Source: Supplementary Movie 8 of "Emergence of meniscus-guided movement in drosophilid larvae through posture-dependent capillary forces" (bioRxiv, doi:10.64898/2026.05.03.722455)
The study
The authors compare larvae of several drosophilid flies (Scaptodrosophila, Drosophila and Chymomyza species) at the water surface and in soft agar, and ask how body shape and posture relate to the way they move.

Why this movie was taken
It belongs to a comparison of body proportions between species. A third-instar larva of Scaptodrosophila coracina, a larger species than the one used for most of the water-surface tests, is placed on 0.5% agar and allowed to burrow ("dig-and-dive" assay). It is a single view through a stereomicroscope with a colour camera; no fluorescent marker is described for this movie. A companion movie shows the same species fed carbon black, which darkens the gut; the caption here mentions no such feeding, but it is not certain that this animal was unfed. The methods give 30 frames per second for this assay; the playback rate of this file is not stated. No clock, scale bar or labels are visible in the first and last frames.

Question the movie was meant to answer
How do the shape and length of the larva's body regions, including the posterior end, behave over time while it is in agar?

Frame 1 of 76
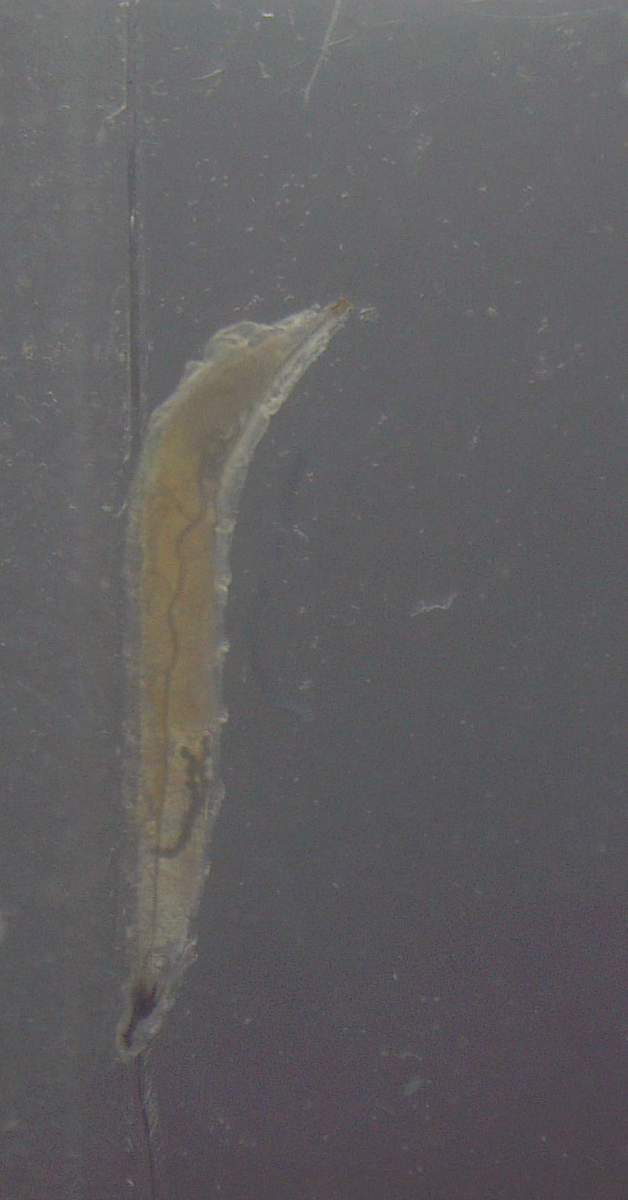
The system is a third-instar Scaptodrosophila coracina larva, a muscular, fluid-filled tube that moves through soft agar. In fly larvae generally, segmental muscles squeeze against pressurised haemolymph, so that shortening one region can widen it or extend another, while the mouth hooks rasp and anchor the front. Paired tracheal trunks carry air forward from the posterior spiracles, so a digging larva keeps its spiracles at the surface and snorkels (shown for Drosophila melanogaster, PMC5584988). The assay asks how far each body region, especially the tail, changes length and shape as the animal digs.

The head lies at the end with a black, forked structure narrowing to the tip, which fits the sclerotised cephalopharyngeal skeleton. The opposite end tapers over a short tail to a small brown tip, which fits the posterior spiracles. A thin, wavy line along the trunk is probably a tracheal trunk; its slack course would let it straighten as the body lengthens. The thicker, kinked dark tube in the front half is probably gut with contents, though a Malpighian tubule is not excluded. In the carbon-fed companion larva black gut fills most of the trunk; here the trunk is pale, so carbon feeding is unlikely.

The front and trunk are now nearly straight, with the tail bent to one side. One frame cannot show whether the larva is moving, how deep it is, or whether the spiracles reach air.

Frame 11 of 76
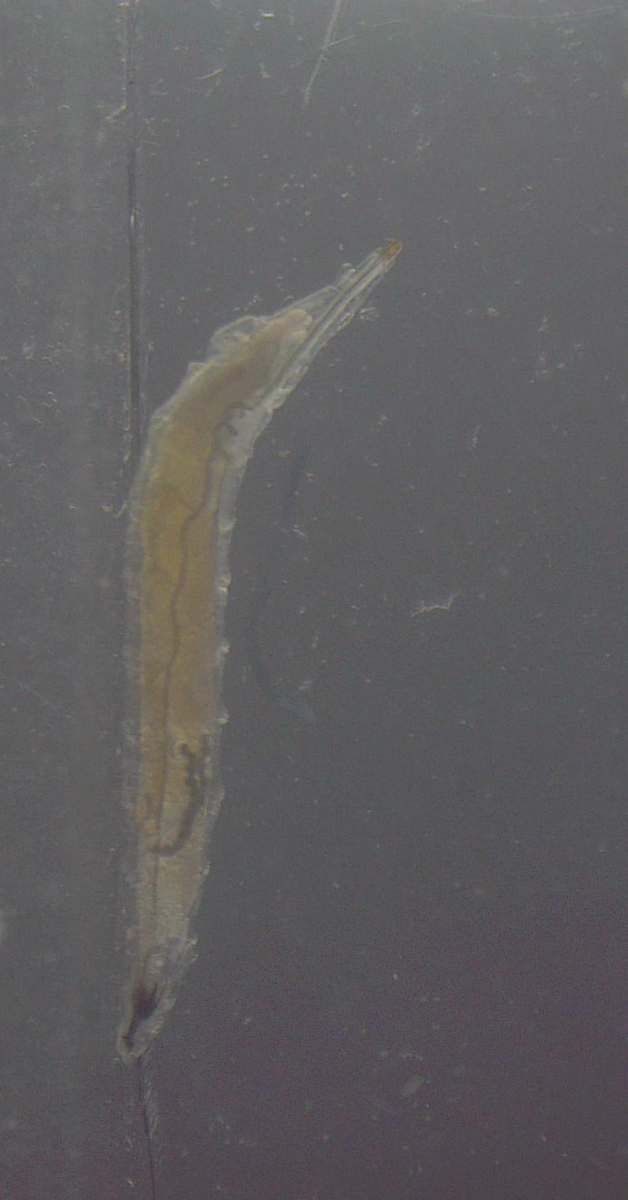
The larva is lengthening its tail while the rest of the body stays put. The spiracle-bearing tip pushes outward by about a tenth of body length, quickly at first and then slowing, while the mouthparts and trunk wall barely move. This is therefore a local extension rather than backward crawling.

The first growth comes largely from the tail's base. A small bump on the tail margin, close to the spiracles at the start, is carried outward by about two-thirds of the tip's advance; only the remaining third is added between bump and tip. As the tail narrows, two straight, parallel tubes stand out inside it, probably the paired tracheal trunks running to the spiracles. The blunt end of the opaque viscera advances only about a third as far as the tip, and clear space opens around it, suggesting that fluid-filled tail is drawn out beyond the gut and fat body. Haemolymph pressure with relaxation of the tail's longitudinal muscles could unfold cuticle at the base, or stretch it, but muscle activity and pressure are not visible.

The wavy line in the trunk stays slack, though slightly smoother, so the airway has given up only a little of its reserve. Such a tail could reach for air while the front stays in place, though no air contact is evident.

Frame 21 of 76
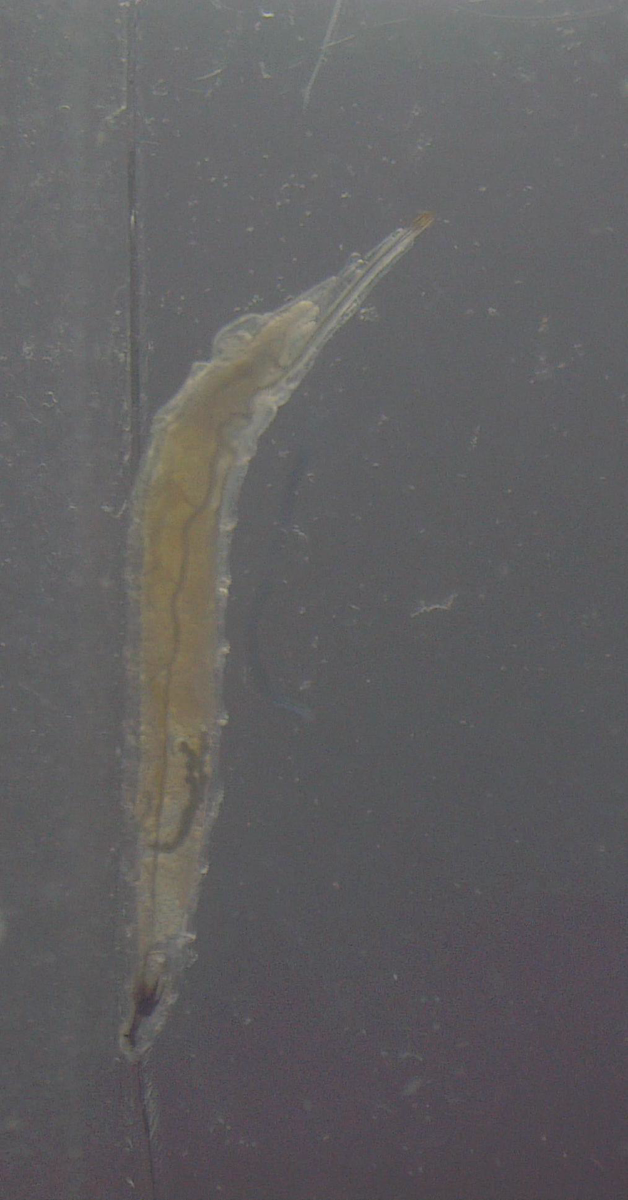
The larva keeps paying out its tail, now in a slow, steady creep: the spiracle-bearing tip moves outward by another 4–5% of body length, roughly half the previous gain, while the mouthparts and trunk hold their place. The blunt end of the viscera advances far less than the tip, so clear tail, rather than the whole hind body, is still being added.

The presumed tracheal tubes now run straight over a longer stretch, and the kinked piece at the tail base has partly unbent and shifted tailward. This supports the idea that slack airway is a reserve, but locally: it is drawn from the tail base, while the trunk's wavy line is little changed. Straightening would let the airway lengthen without stretching its wall much.

Particles beside the tail stay put as it slides past, so the tail probably drags little agar with it. Sustained internal pressure against slowly yielding cuticle or muscle could explain the creep, but neither is visible.

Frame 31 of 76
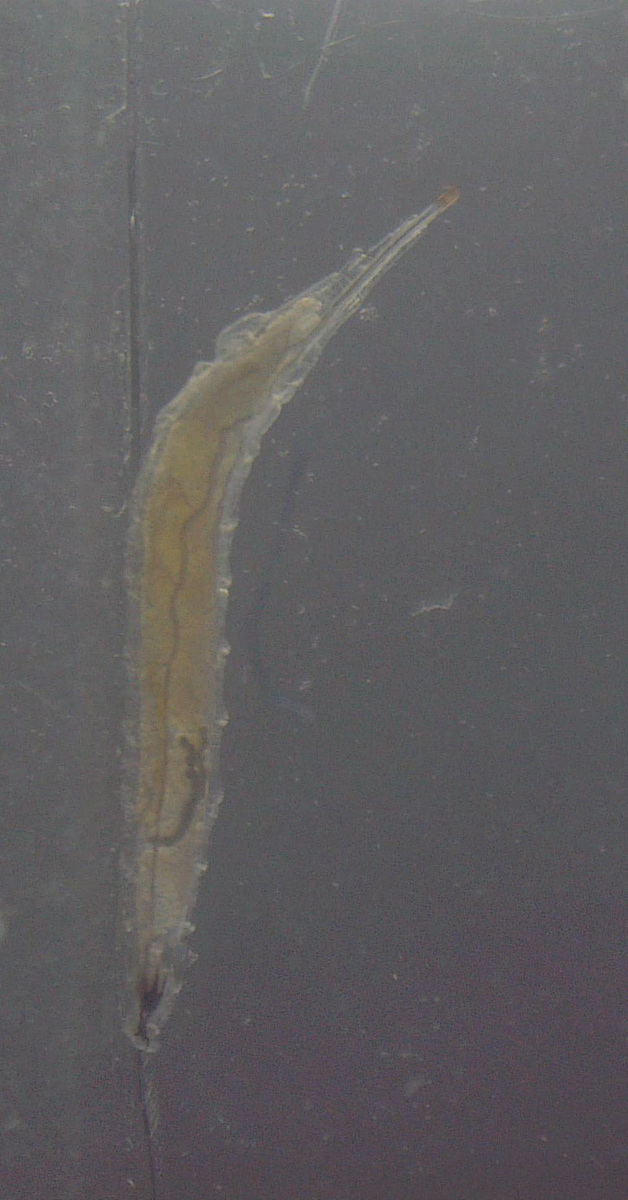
The larva is still paying out its tail while its head, quiet until now, begins to move. The spiracle-bearing tip gains about another 4% of body length at a nearly even pace, similar to the last interval, so the creep has not yet reached a limit. The blunt end of the viscera hardly advances, and the bend at the tail base holds. The added length therefore comes mainly from the clear, narrowing tail, where the presumed tracheae stay straight and nearly parallel.

Late in the interval the mouthparts swing from an oblique position toward the body axis and draw back by about 1% of body length. The dark gut loop also shifts slightly tailward. Head muscles are probably repositioning the hooks, perhaps before a digging stroke, although passive recoil is possible. Because the tail was extending well before this movement, the head shift cannot be what started it. Any tissue displaced from the front could add only a little, and air contact remains unproven.

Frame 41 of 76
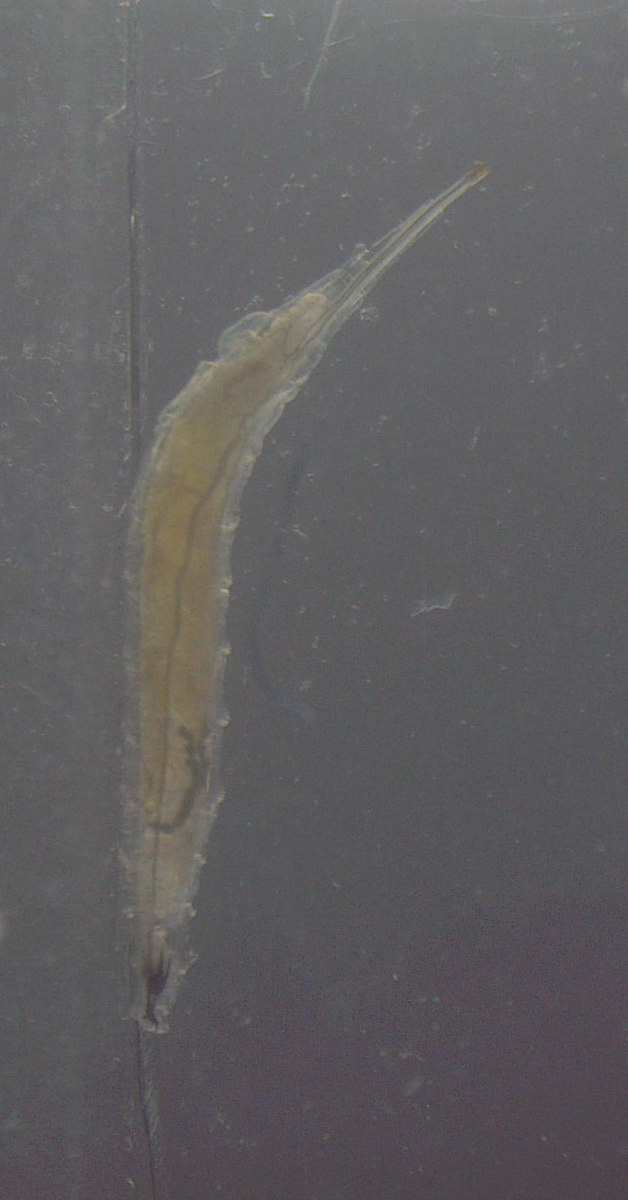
The larva now lengthens its tail while drawing its head back, so both ends travel tailward. The spiracle-bearing tip advances about another 4% of body length at a near-even pace. The mouthparts withdraw by roughly 2%, smoothly and continuing the earlier shift, so net lengthening is only about half the tip's advance. A sustained withdrawal argues against my earlier suggestion of a digging stroke.

The front body wall shortens along a gradient: bumps on the margin just behind the mouthparts travel nearly as far as the head, those between the head and the dark gut loop less than half as far, and those alongside the loop and on the trunk hardly move. The loop moves tailward about two-thirds as far as the mouthparts, clearly more than the wall beside it. Internal organs are therefore probably sliding inside that wall while the segments ahead contract. Gut moving in advance of the body wall is known in crawling fly larvae (PMC4959844). Contraction of head and front-segment muscles could push a little haemolymph tailward and help sustain the extension.

The trunk's wavy line, the presumed trachea, is now smoother, and its side branches slide tailward past the fixed trunk wall. The growing tail probably now draws on the trunk airway too, although the slack released there is small beside the tip's advance.

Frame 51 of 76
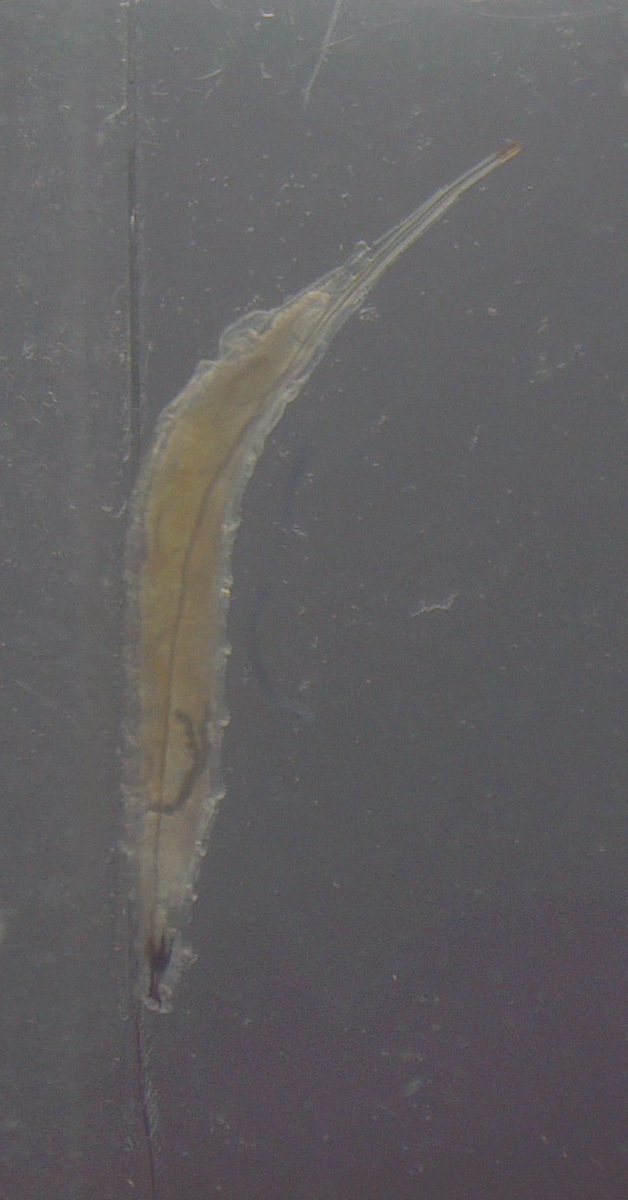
The larva continues the same two-ended movement: the spiracle-bearing tip advances about another 4% of body length at an even pace, while the head withdraws by about 2%. The blunt end of the viscera, the wall beside the tail base and the small bump on the tail margin stay almost fixed, so nearly all the new length is in the clear tail beyond that bump. The tail grows by close to a fifth of its own length and thins, bringing the presumed tracheae closer together.

The front wall keeps shortening in a gradient, most strongly just behind the mouthparts and fading to almost nothing on the trunk. The gut loop slides tailward nearly as far as the mouthparts, outrunning the wall beside it, and its kinked front-to-back folds begin to open into a smoother curve. The soft front edge of the head also draws in, so the head itself is shortening, not just its internal skeleton shifting.

The trunk's presumed trachea has lost nearly all its waves. Straightening alone yields well under 1% of body length here, so the airway must mostly be fed by sliding tailward as a whole, which its side branches visibly do, or by stretching. Head muscles could be pulling the front inward; alternatively, tension along the straightening airways may help drag it back. The movie cannot separate these, and nothing shows that the spiracles have reached air.

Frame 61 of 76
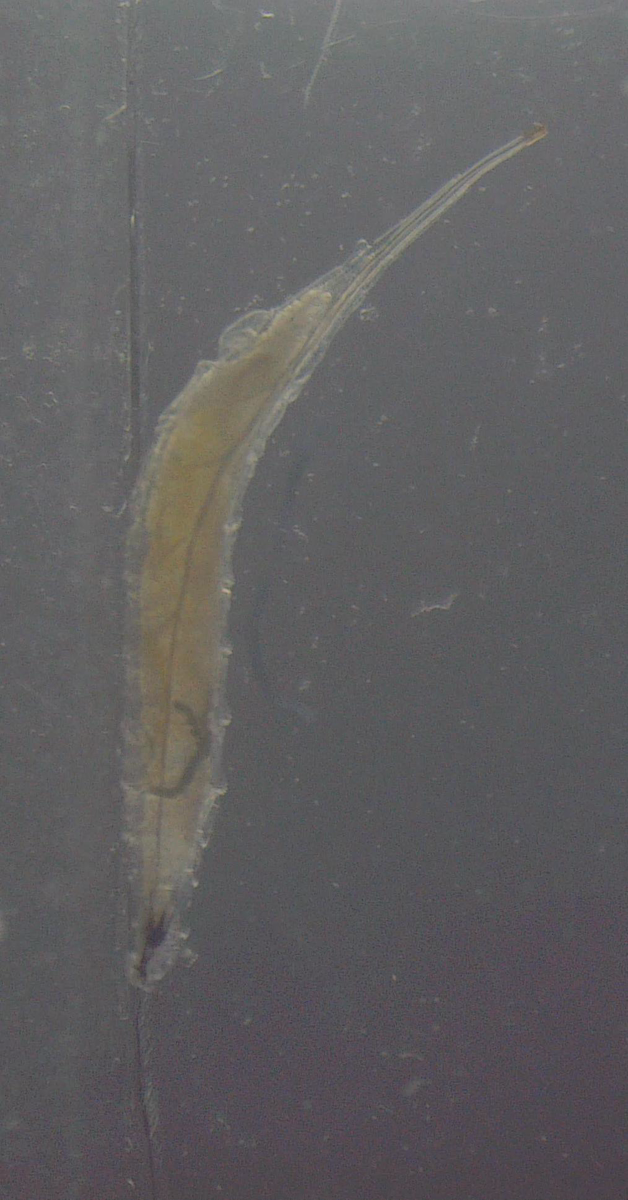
The larva is now almost trading head length for tail length. The spiracle-bearing tip still advances steadily, but by only about 3% of body length, while the head withdraws by roughly 2%. Net elongation is therefore small, around 1%. The blunt end of the viscera and the trunk's marginal bumps stay fixed, so the clear tail still provides the added length. The shortening stays in front: wall bumps near the head follow it for more than half its distance, those level with the loop much less.

The lower end of the gut loop shifts tailward about twice as far as its upper end, so the loop shortens and bows open instead of sliding as a unit. Front organs are probably being packed together as the head shortens, which could displace some haemolymph backward. The trunk's presumed trachea was already almost straight and straightens no further, yet the tail still gains length, so exhausted trunk slack has not stopped it. Its side branches keep sliding tailward, which suggests the airway is being paid out from the front.

Late on, the mouthparts tilt obliquely again while still retreating. This favours some active head-muscle repositioning alongside any passive pull, but no digging stroke follows yet.

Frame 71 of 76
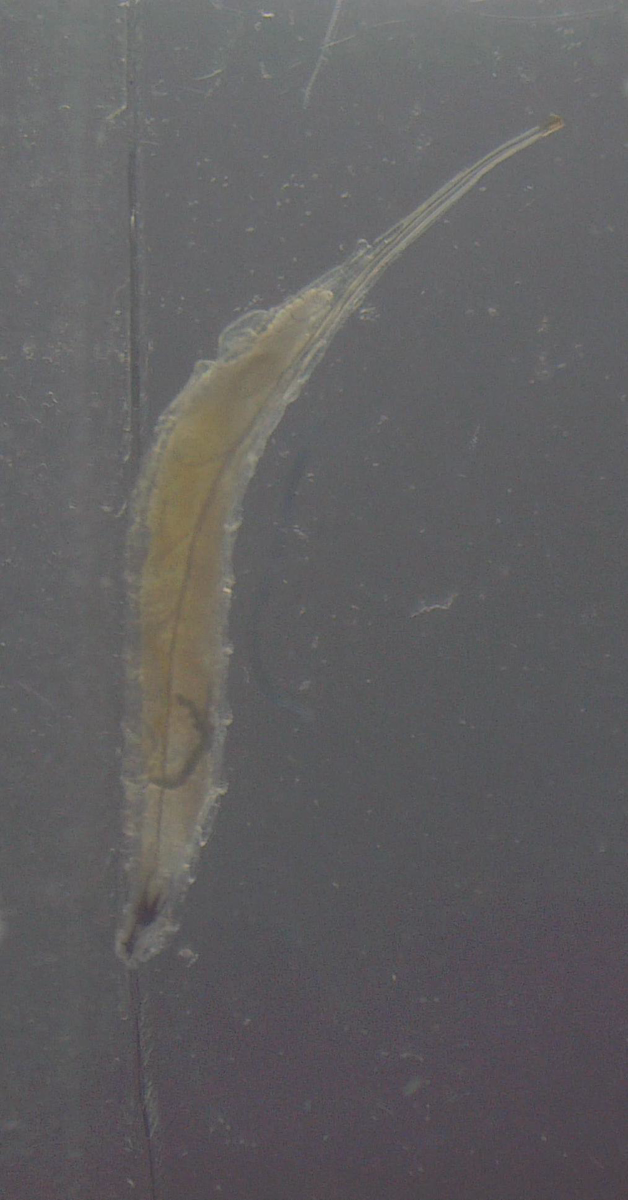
The larva's tail is nearing the end of its slow extension, and the animal as a whole has stopped getting longer. The spiracle-bearing tip gains only about 2% of body length, while the soft head front withdraws by 2–3%, so head shortening now cancels or slightly exceeds tail growth. A second interval of slowing makes a real limit more likely. The trunk's presumed trachea has been straight for some time while the tail went on growing, so its slack is an unlikely brake; fully extended cuticle, taut tail muscles or fading pressure are better candidates.

The mouthparts retreat and swing farther to one side, while the gut loop moves tailward less than half as far, both its ends together. The front-wall bumps have also nearly stopped, so shortening is now concentrated at the head and the tissue just behind it is being compressed. Since the head began to withdraw, the trunk's freely visible margin has also moved outward by about 4–5% of body width while the opposite margin held, as expected if fluid displaced from the front is widening the trunk, although slight rolling could mimic this.

A small fragment beside the head stays put as the head pulls away, so it is probably agar or debris, not cuticle. Continued sideways turning favours active head muscle over a purely axial tracheal pull, but the larva neither digs nor visibly reaches air.

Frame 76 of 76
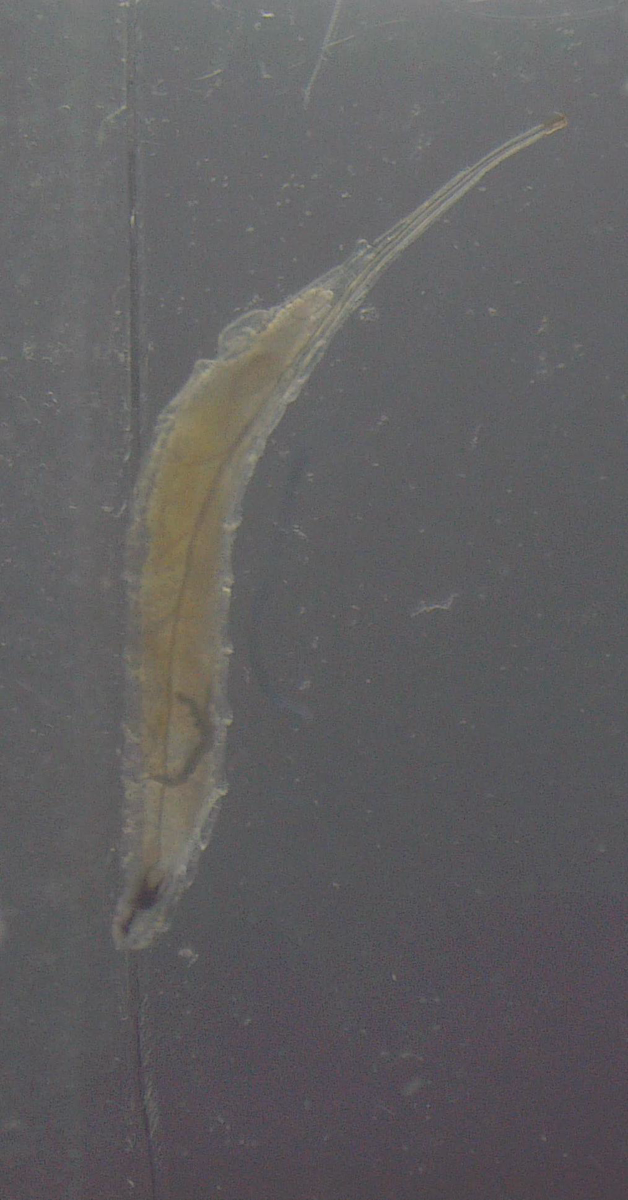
The larva has almost stopped lengthening its tail but keeps drawing in its head, so the whole animal now shortens by about 1%. In this interval, half as long as the earlier ones, the spiracle-bearing tip gains well under 1% of body length, while the head front and mouthparts withdraw steadily by about 1.5%. The gut loop barely moves, and the front-wall bumps edge back headward by a fraction of a percent instead of following, so the tissue between loop and mouthparts is compressed further.

Head retraction that continues as tail growth fades suggests that fluid displaced from the head no longer feeds the tail, though it may have done so earlier. The trunk keeps the extra width it gained but widens no further, so where the fluid now goes is unclear; the front just behind the head could be taking it up. The mismatch also favours head muscles over drag from a lengthening tail.

The clear tail now makes up nearly a third of the larva, and most of that lies beyond the small marginal bump near its base, which has scarcely shifted since early in the movie. The trunk wall held its length throughout. The tail therefore changes length largely independently of the trunk, a useful property for reaching air, though this movie shows neither air contact nor re-shortening of the tail.

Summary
The larva works as a fluid-filled muscular tube whose tail can lengthen while the trunk stays in place. At frame 1 the tail was short and opaque viscera reached close to the spiracles, so in hindsight it started largely retracted. By frame 21 the spiracle-bearing tip had moved out quickly and then slowed. It crept outward steadily to about frame 51, slowed again, and had nearly stopped by frame 76. The total advance was roughly a third of the starting body length. Until frame 11 about two-thirds of the gain came from the tail base; later growth was almost all in the tail beyond it. From about frame 27 the head withdrew, by just over a tenth of the starting length, and the front body wall shortened behind it in a gradient that faded to nothing at the trunk. The whole animal grew only about a fifth, peaking near frames 61–71 before shortening slightly. The presumed trachea unkinked at the tail base, was nearly straight in the trunk by about frame 51, and slid tailward through the trunk. Internal pressure extending the tail is the probable drive, but it was not visible. At 30 frames per second, 76 consecutive frames would last about 2.5 seconds; the playback rate is unconfirmed.

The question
The movie answers this partly. It clearly shows that body regions change length unequally. The clear tail grows from a short stub (frame 1) to nearly a third of the body (frame 76), becoming narrow and slightly curved. The trunk wall keeps its length, position and bend, and widens by only about 4–5% while the front shortens. The head is almost still to frame 21, then shortens and turns (frames 41, 61 and 76). This movie shows one larva, one extension and no retraction. The companion movie of a carbon-fed larva of the species shows the tail shortening and lengthening twice, with the head end drawn in around the first lengthening, so the movement is reversible and not unique to this animal. Without a scale bar, only relative lengths can be given. There is no completed dig, visible air contact or second species, so the movie cannot link tail length to burrowing or breathing.

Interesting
The presumed trachea is wavy at frame 1 and nearly straight by about frame 51, yet the tail advances further. The waves in the trunk stored only about 1% of body length, far less than the tail gained, while the airway's side branches slid tailward by roughly 6% of body length past a fixed wall. The airway is therefore mostly fed by sliding, by unkinking at the tail base, and perhaps by stretching; a slack limit is unlikely. Tracing the whole airway against tail length over repeated extensions, and across species, would test it.

A small bump near the tail base hardly moves after frame 21, while the tail beyond it grows about eightfold from frame 1. The extensible zone therefore lies mostly beyond this bump and the blunt end of the viscera. Because the hindgut must reach the anus, that zone may also lie behind the anus, but the bump's anatomy is unknown. Marks along the cuticle would locate the stretch and separate unfolding from uniform stretching.

The head starts withdrawing after the tail starts extending, and continues as the tail stops. Fluid displaced from the front may have helped the middle of the extension and widened the trunk, but it cannot have started the movement. This suggests partly separate control of the two ends, though pull through internal organs could contribute. Confidence is low from one animal. Recording muscle activity, or extension with the head gently restrained, would help separate these.

